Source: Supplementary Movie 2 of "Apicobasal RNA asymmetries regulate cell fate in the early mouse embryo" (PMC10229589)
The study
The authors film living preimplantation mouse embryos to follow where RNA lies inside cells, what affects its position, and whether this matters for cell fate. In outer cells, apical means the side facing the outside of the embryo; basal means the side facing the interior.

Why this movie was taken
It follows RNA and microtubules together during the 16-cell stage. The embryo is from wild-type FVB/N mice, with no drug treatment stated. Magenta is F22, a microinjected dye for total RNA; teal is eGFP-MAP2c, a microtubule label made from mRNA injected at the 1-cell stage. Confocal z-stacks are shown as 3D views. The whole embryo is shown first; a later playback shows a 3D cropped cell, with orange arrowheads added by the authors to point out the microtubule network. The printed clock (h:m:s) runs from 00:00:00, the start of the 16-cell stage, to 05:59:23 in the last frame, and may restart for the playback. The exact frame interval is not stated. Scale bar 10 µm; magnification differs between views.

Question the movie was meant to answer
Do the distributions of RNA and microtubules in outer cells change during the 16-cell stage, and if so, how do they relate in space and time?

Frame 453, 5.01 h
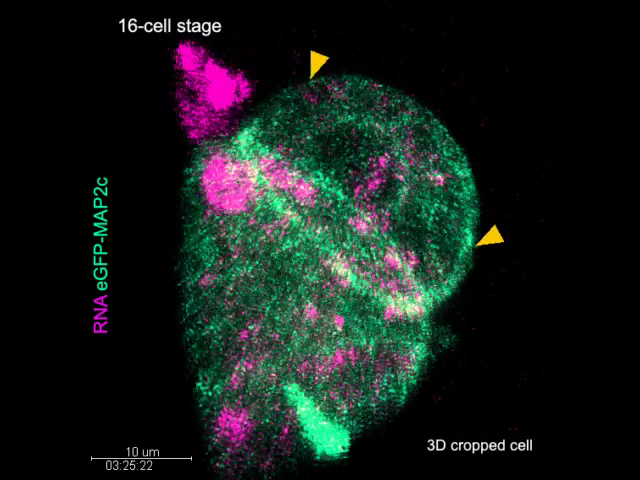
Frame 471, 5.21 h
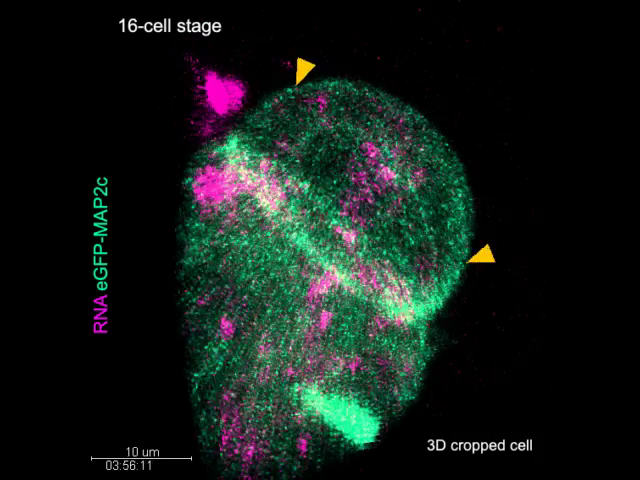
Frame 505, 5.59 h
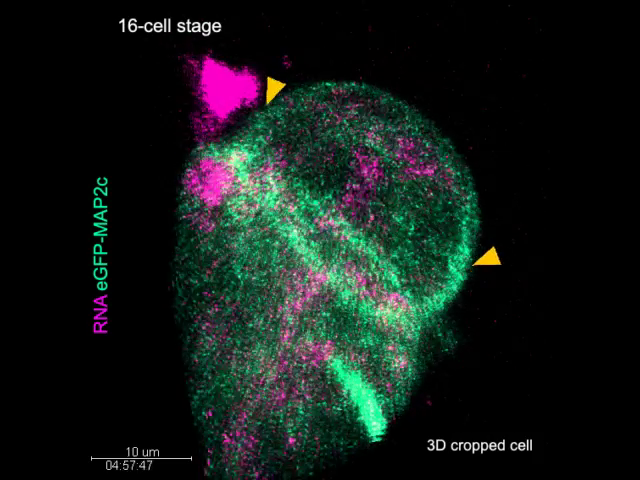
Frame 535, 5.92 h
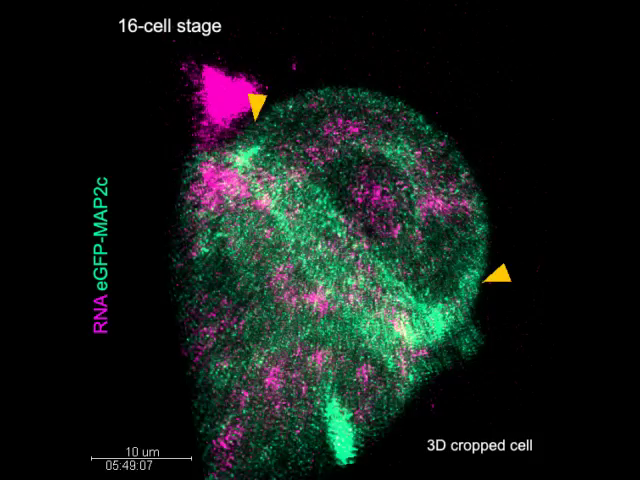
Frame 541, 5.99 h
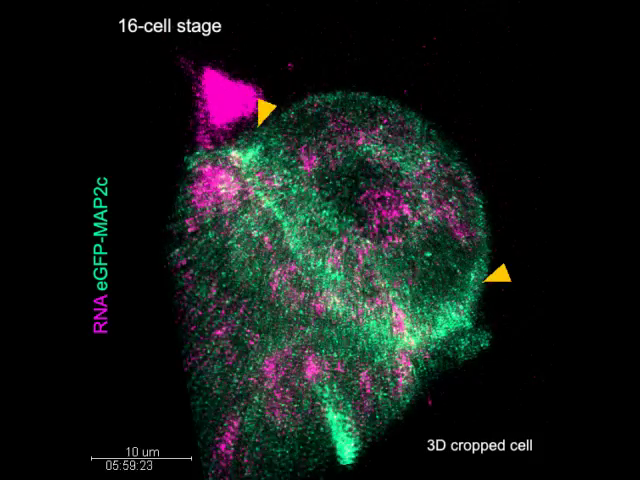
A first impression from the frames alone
RNA returns toward the apical and lateral sides late in the stage while bulk MAP2c stays basolateral. Seen: to about 3:25 the RNA lies mostly basally. From about 4:37 patches appear lateral to the presumed nucleus, and from 5:08 under the apical surface, while basal RNA thins. The basal-to-apical RNA ratio noted falls from above 3 to about 1.6, while MAP2c stays more than twice as strong basally. The authors' arrowheads already bracket most of the free surface before the apical patches appear. Inference: a sparse apical network could be enough to receive RNA-bearing organelles, perhaps through a change in motor balance or track polarity rather than in microtubule mass. Alternatives are release from basal anchors, cell rotation or diffuse dye signal.

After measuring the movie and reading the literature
Diffuse RNA appears on outer cell's apical side
In one filmed outer cell of a 16-cell mouse embryo, RNA first gathers at the inner (basal) side, then from about 3.4 hours a fainter, more diffuse RNA signal builds up toward the outer surface, while the bulk of the microtubule label stays on the inner side.

The tests this claim most needs, 3D registration to the cell's own axis and a nuclear marker, cannot be run on these projected movies. What follows is one clear cell, one partial repeat and one counter-example.

In outer cells of the 16-cell mouse embryo the source paper describes one direction: RNA moves from apical to basal, arrives at about 6 h, and stays. The playback cell in Supplementary Movie 2 does something else. RNA clusters are basal by 0.5-1 h, and basal-third RNA is roughly four to five times apical-third RNA until about 3.1 h. The ratio then falls to 2.1 at 4.3 h and 1.3-1.6 at 5.3-6 h. Apical signal about doubles and basal signal drops, so this is not bleaching, although mean signal over the measured cell area also falls. Other axis placements, a nuclear mask and the whole-embryo view agree. MAP2c stays basal; 'twice as strong' depends on including the basal band. The change starts earlier than the first reader thought, and basal clusters persist.

Geometry counts against a simple reading. After about 5 h the basal band broadens and a neighbouring bridge swings, and the MAP2c peak already shifts against my landmarks from about 4 h. Still, about 70% of the ratio change, and a bit over half of the apical rise, is complete by 4.45 h. Some late signal also overlies the nucleus.

The authors' slice helps: in Fig. 2b, apparently the same cell at 6 h has a fine RNA haze above a mostly empty nucleus, weaker at 4 h, with basal clusters present. The passages read do not mention it. This favours dispersed cytoplasmic RNA.

What carries it is untested. In one fixed region of Movie 5, late apical F22 is poor in LAMP1: the ratio rises to 2.6 while the basal ratio stays near 1. That speaks against basal RNA-lysosome clusters simply going back, the first reader's idea, and fits the apical foci the paper already describes. But tissue moves through that region, and a whole-embryo measure gave no clean late rise.

Movie 1 and Supplementary Fig. 2a show RNA basal late in the stage. The paper's 'maintained' plot has three traces of basal intensity, without the apical side.

So the observation is confirmed for one cell, cause unknown. A 3D time course with membrane, nuclear and LAMP1 labels, scoring apical dispersed and basal clustered RNA separately from 3 to 10 h, would decide it.

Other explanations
1. Cell tilt, or a changing 3D crop (about 30% as main cause). For: after about 5 h the basal band widens from mostly 24-51 to 57-84 px, and a neighbouring bridge turns from about 30-54 to 13-22 degrees and shortens; the basal MAP2c peak already shifts from about 4 h. Against: about 70% of the ratio change, and a bit over half of the apical rise, is complete by 4.45 h, when band width (33-45 px), cell height (149-156 px) and bridge angle (39-54 degrees) are still in or near their earlier range; MAP2c asymmetry does not fall. A 3D registration test is needed and could not be run.

2. Nuclear or nucleolar dye (about 15% as main cause, likely a contributor). For: late signal over the dark nuclear disc; the upper-left outer cell gains a diffuse patch over a MAP2c-poor area; a reviewer notes F22 stains nucleoli. Against: effect survives disc removal, though that disc was found automatically and is noisy; rim patches lie outside it; the Fig. 2b nucleus is mostly empty apart from one spot. A nuclear marker is needed.

3. RNA-bearing organelles carried back along a sparse apical network, the first reader's idea (about 10%). For: the paper proposes minus-end-directed retention of apical foci. Against: the late apical F22 in movie 5 is LAMP1-poor (1 region). No foci can be tracked at 10-min intervals; untested.

4. Microtubule loss releasing RNA, as with nocodazole: unlikely (<5%), because basal MAP2c does not decline. Effects of MAP2c overexpression or light exposure are not excluded.

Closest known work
PMC10229589 (the source; the only paper opened): same dye, stage and, it seems, same cell. It reports dispersed, translationally active apical RNA foci late in the stage, and basal clusters that depend on microtubules. Left as new: the order in time in this cell (basal peak, then apical gain from about 3.4 h) and, in one region of another movie, its poverty in LAMP1. The paper presents the gradient as building and then maintained.

Not opened, abstract only: PMC4111899 (8-cell nuclei move basally with microtubules and kinesin; other cargo and stage) and PMC7952726 (kinesin-1 distributes mRNAs and ribosomes in heart muscle cells; analogy).

Five searches, titles and abstracts of open papers only, found no report of a late apical RNA gain in mouse morula cells.

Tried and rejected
First basal line: its ratio (about 4 to 1.1) was inflated because the line drifted inside the basal band; replaced by offset lines in a check. Automatic nucleus finding was noisy; disc ratios are indicative only. Other outer cells in the whole-embryo view could not be read (the maximum often fell on the box edge), so no second cell in this movie supports the claim. Red-only area over the whole movie-5 embryo starts high (0.56), dips to 0.34 and ends at 0.53, without the clean late rise I looked for, and intensities step at about frame 319; it does not support the claim. Bleaching and saturation rejected: the apical signal rises; saturated fraction at most 1%. Folder other7 could not be viewed.

